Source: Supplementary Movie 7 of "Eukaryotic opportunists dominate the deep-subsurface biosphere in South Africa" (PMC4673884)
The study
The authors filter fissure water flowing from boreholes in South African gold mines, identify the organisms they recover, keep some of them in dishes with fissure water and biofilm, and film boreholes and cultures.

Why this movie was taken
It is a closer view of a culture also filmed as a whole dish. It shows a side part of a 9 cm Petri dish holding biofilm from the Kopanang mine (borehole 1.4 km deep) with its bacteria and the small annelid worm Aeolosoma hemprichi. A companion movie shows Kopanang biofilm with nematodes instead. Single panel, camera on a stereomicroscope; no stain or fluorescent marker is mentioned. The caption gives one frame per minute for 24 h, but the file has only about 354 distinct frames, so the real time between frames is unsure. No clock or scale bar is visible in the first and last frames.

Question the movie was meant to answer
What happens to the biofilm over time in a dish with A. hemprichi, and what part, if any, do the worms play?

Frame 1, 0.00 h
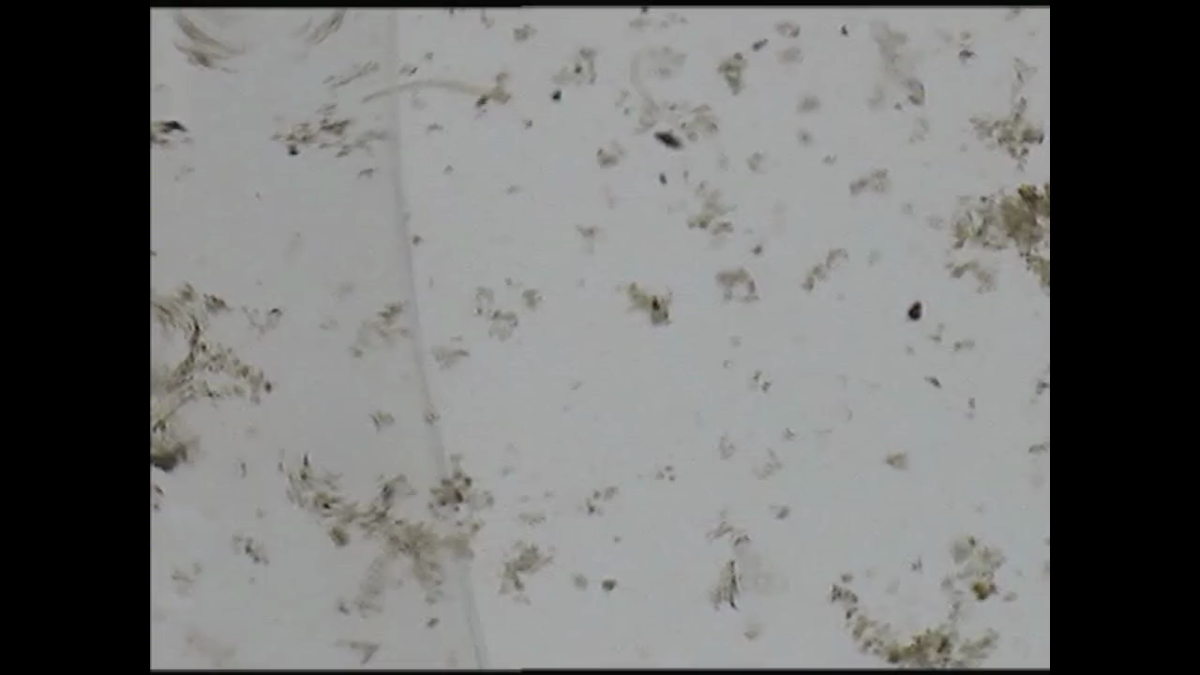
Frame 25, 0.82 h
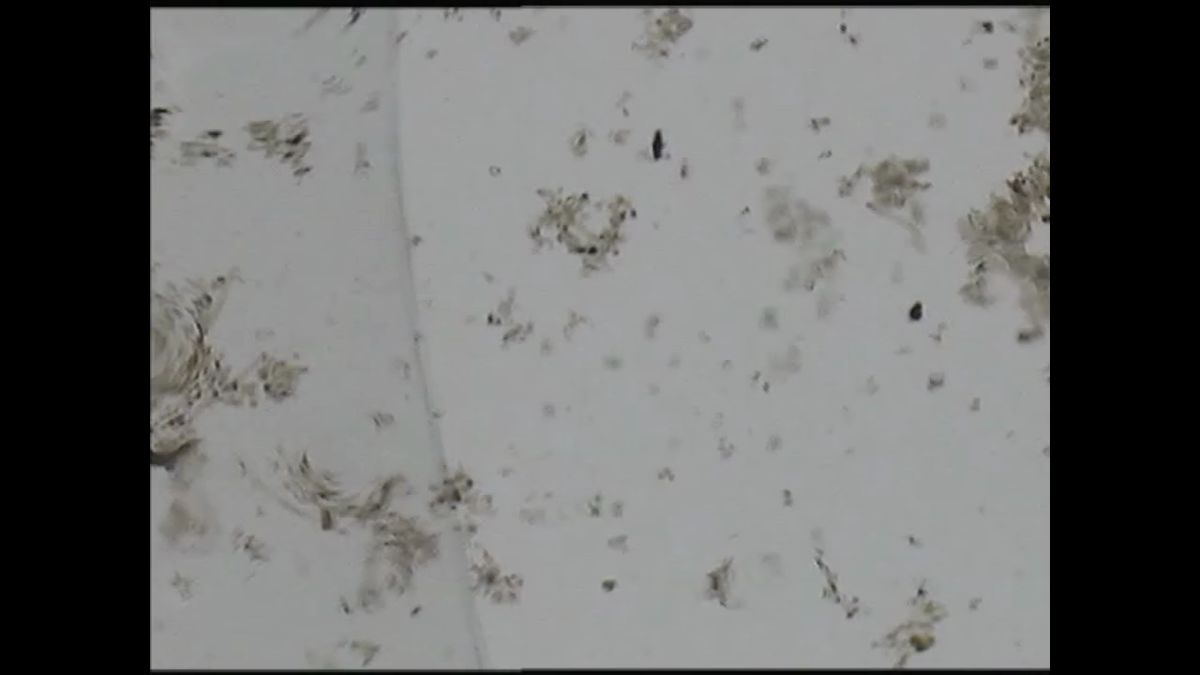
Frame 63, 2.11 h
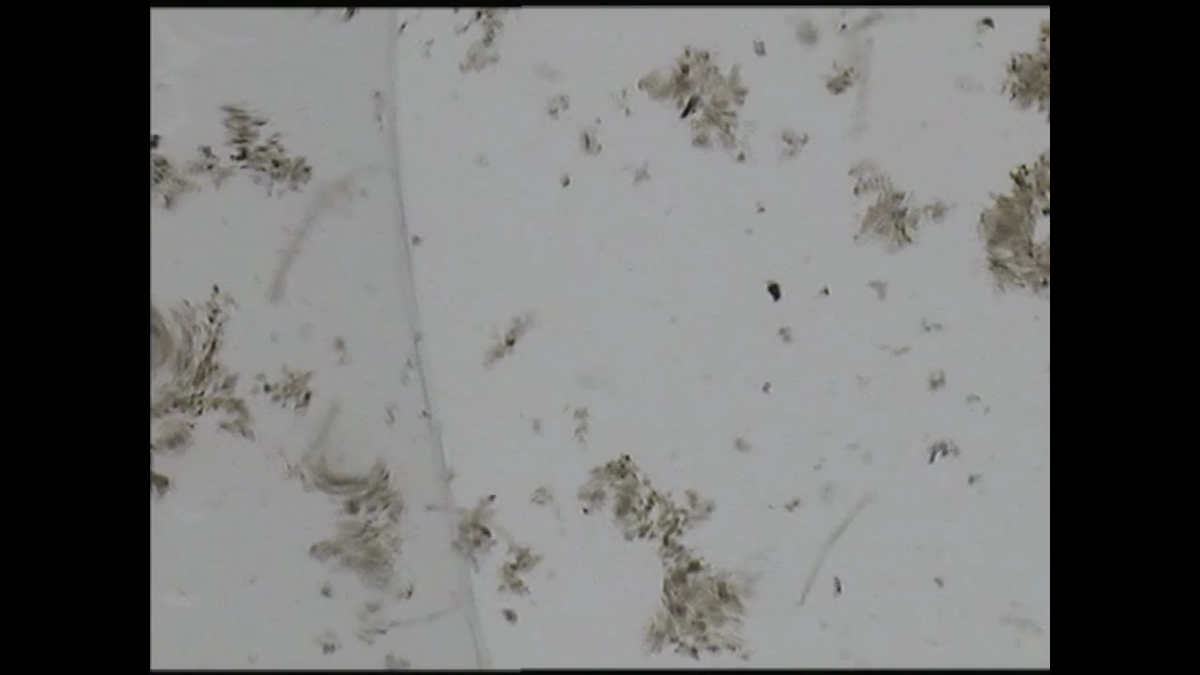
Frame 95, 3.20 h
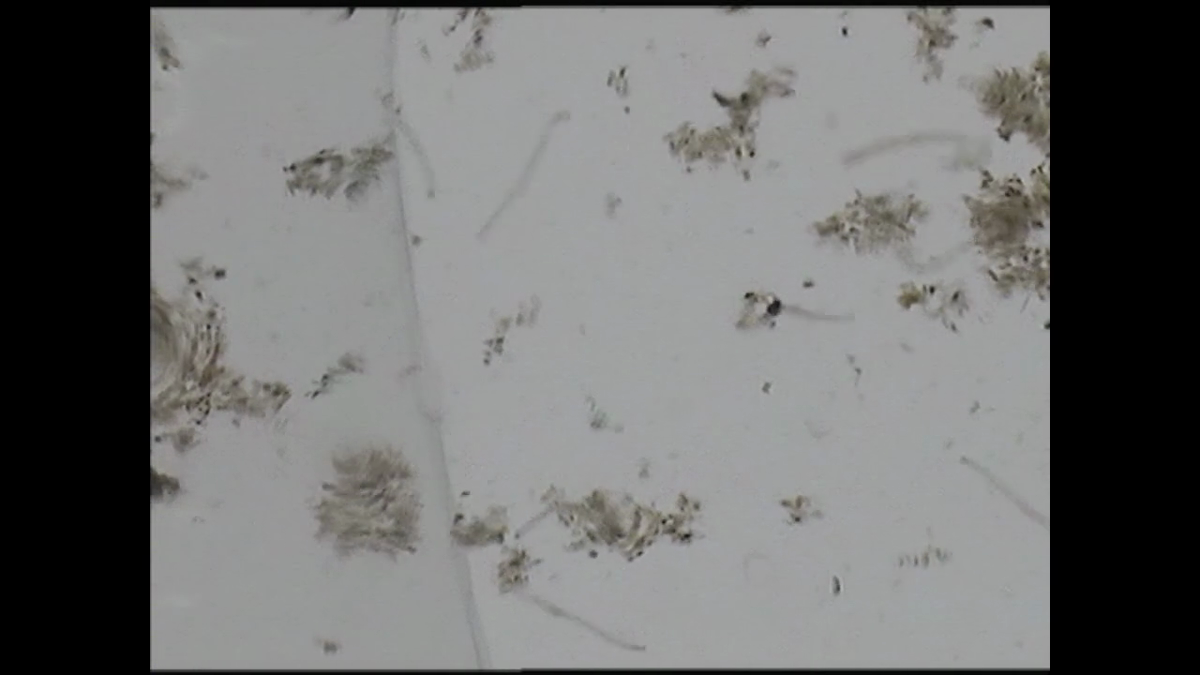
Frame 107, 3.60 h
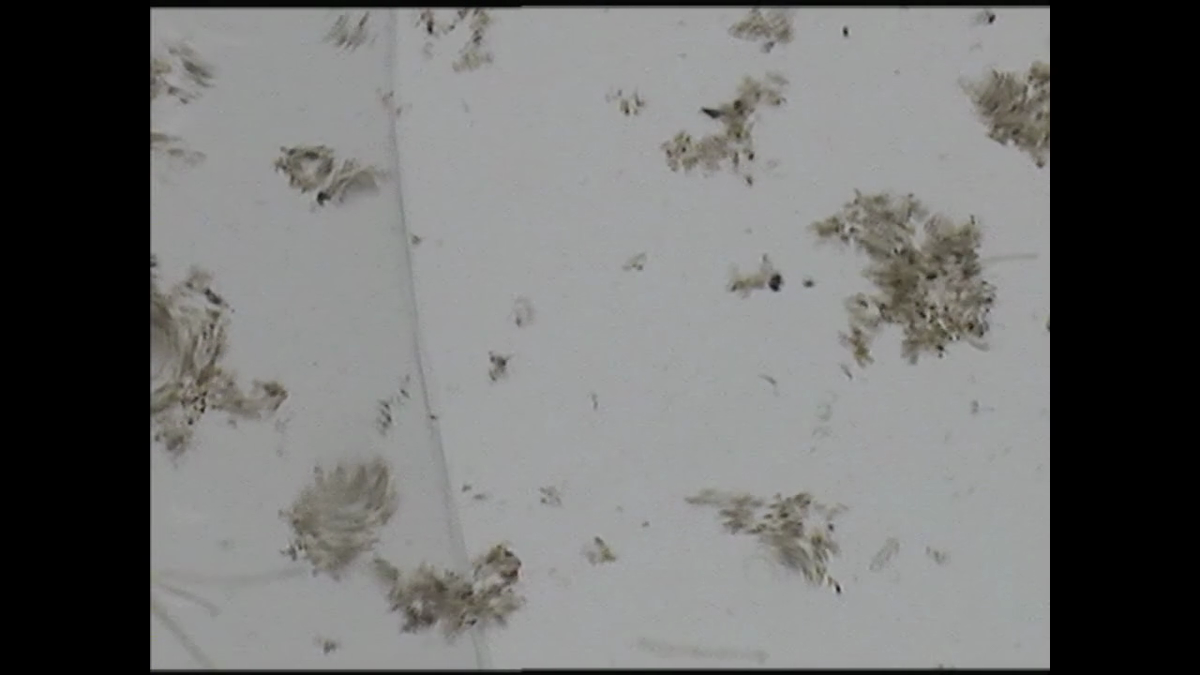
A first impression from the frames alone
Worms carry biofilm pieces and the scattered culture becomes a few clumps, so the grazer may act as a gatherer. Frames: the notes count about 150 separate flocs at 0 h, about 56 at 4.01 h and about 40 at 8.09 h, with no sustained change in total biofilm area. Flocs cross bare floor with a worm on them at 4.28-4.35, 8.77-8.97 and 9.99-10.54 h while floor grains beside them stay put. Established: aeolosomatids are known mainly as ciliary feeders on bacteria and detritus. Inference: in this sealed food web the worm also reshapes its bacterial habitat, which could alter diffusion, shelter and where food lies. The field is open, so some pieces were exported rather than merged.

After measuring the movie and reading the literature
Small worms sweep biofilm scraps into clumps
In a dish of mine-water biofilm, loose scraps become a few large clumps and worms are seen on some scraps as they move, which the source paper already reports and explains as worm movement.

Two tests fall short. The decisive one, worm-free or anaesthetised-worm dishes with equal biofilm, cannot be run: the only control is one nematode dish with about 25 blobs against about 200. And contact before movement was not demonstrated across events. Scored blind, a worm touched 3 of 24 flocs about to vanish and 1 of 24 that stayed; loosely scored, 4 and 5. An automatic score gave 18.7% of 203 against 8.5% of 2,117, but worms shifted in time reached the same 18.7% at most, mean 12.1%. Worms move far between frames, so these tests are weak both ways.

The clumping itself is clear. Flocs fall from about 108 to 24 by nominal 8 h while weighted size rises about fivefold, and a stricter threshold agrees. Biofilm area is not constant, as the first reader thought: it about doubles, then falls by a quarter when one large clump leaves between frames 333 and 335. Merging, import and export are mixed in this view.

Worms do carry some pieces. In all 3 episodes named by the first reader a worm is visible on a displaced floc; in frames 123-135 a floc crosses bare floor to the right-hand clump while grains beside it stay. These were chosen, not random, episodes.

The whole-dish worm movie also coarsens, from about 224 blobs to 140, with weighted size rising from 15 to 52 px; the nematode dish shows no trend. The two worm movies may be of the same dish. Worm movement as main cause is the best reading, at about 0.85; passive clumping is not excluded.

None of this is new. This movie's caption says clustering comes from worm movement, not feeding and not specific gathering. Supplementary Note 3 says biofilm sticks to the setae and is merged unintentionally until too big to move, and calls it redistribution. The text lists clumping as a trait of the species, and Supplementary Fig. 8 shows burrowed, coated biofilm. Figs 1 and 2 show worm and biofilm but not clumping. A ciliate that enlarges sludge flocs has been called an environmental engineer.

What this check adds is a time course, a warning about the control, and the limit that contact was seen in few events. My size measure did not confirm that the largest clumps stop moving: 2 of 28 vanished. Adhesion by setae, purposeful gathering and effects on diffusion, shelter or food are untested here. The observation stands, the broader interpretation is partly supported, and interest is low.

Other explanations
1) Passive settling, currents or flocculation: single flocs travel while nearby grains stay and the nematode dish shows no trend; not excluded, as that dish has little biofilm and 21 of 24 vanishings show no worm beforehand. About 0.08 as main cause. 2) Grazing removes small flocs: cannot alone give the fivefold rise in weighted size, but feeding was not measured. About 0.03. 3) Export from the open field: certain for one large clump; Movie 6 shows the whole dish coarsening, from a peak near 224 blobs to about 140 and weighted size 15 to 52 px. About 0.03 as main cause. 4) Segmentation artefact: two thresholds and the eye agree; about 0.01. In Movie 6 the early rise in count reflects changing light or settling, so only the later fall is used.

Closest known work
PMC4673884 (opened, text passages and supplement): same movie, same finding, same proposed mechanism. Left as new: only a time course of counts and a note that the control is not matched. Its reference 10, Peng et al. 2006 (not opened; known through Note 3), on sludge reduction by A. hemprichi, where Note 3 says clumping was read as eating. PMC5856895 (opened by keyword passages): the ciliate Aspidisca cicada enlarges sludge flocs and is called an environmental engineer; similar habitat effect, but the suggested cause is bacterial EPS, not carrying. PMC6441204 (not opened, abstract opening only): flatworm mucus as habitat engineering for bacteria and nematodes.

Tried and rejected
Blind contact scoring: 3 of 24 against 1 of 24, loose 4 against 5; no clear difference. Automatic contact scoring: equals its null maximum. An earlier looser movement score (22.7% against 8.7%) is confounded, since a worm lying over a floc lowers the correlation, and some of its 'moved' events were not movements. Size limit on movement: vanishing 10.9% at 60-150 px, 3.3% at 1,500-5,000 px, but 2 of 28 (7.1%) above 5,000 px, so 'too big to move' is not shown by this measure. Movie 5 as a matched control: rejected for low biofilm. Needed but cannot be run: worm-free and anaesthetised-worm dishes at equal biofilm mass. Searches gave no closer open paper.

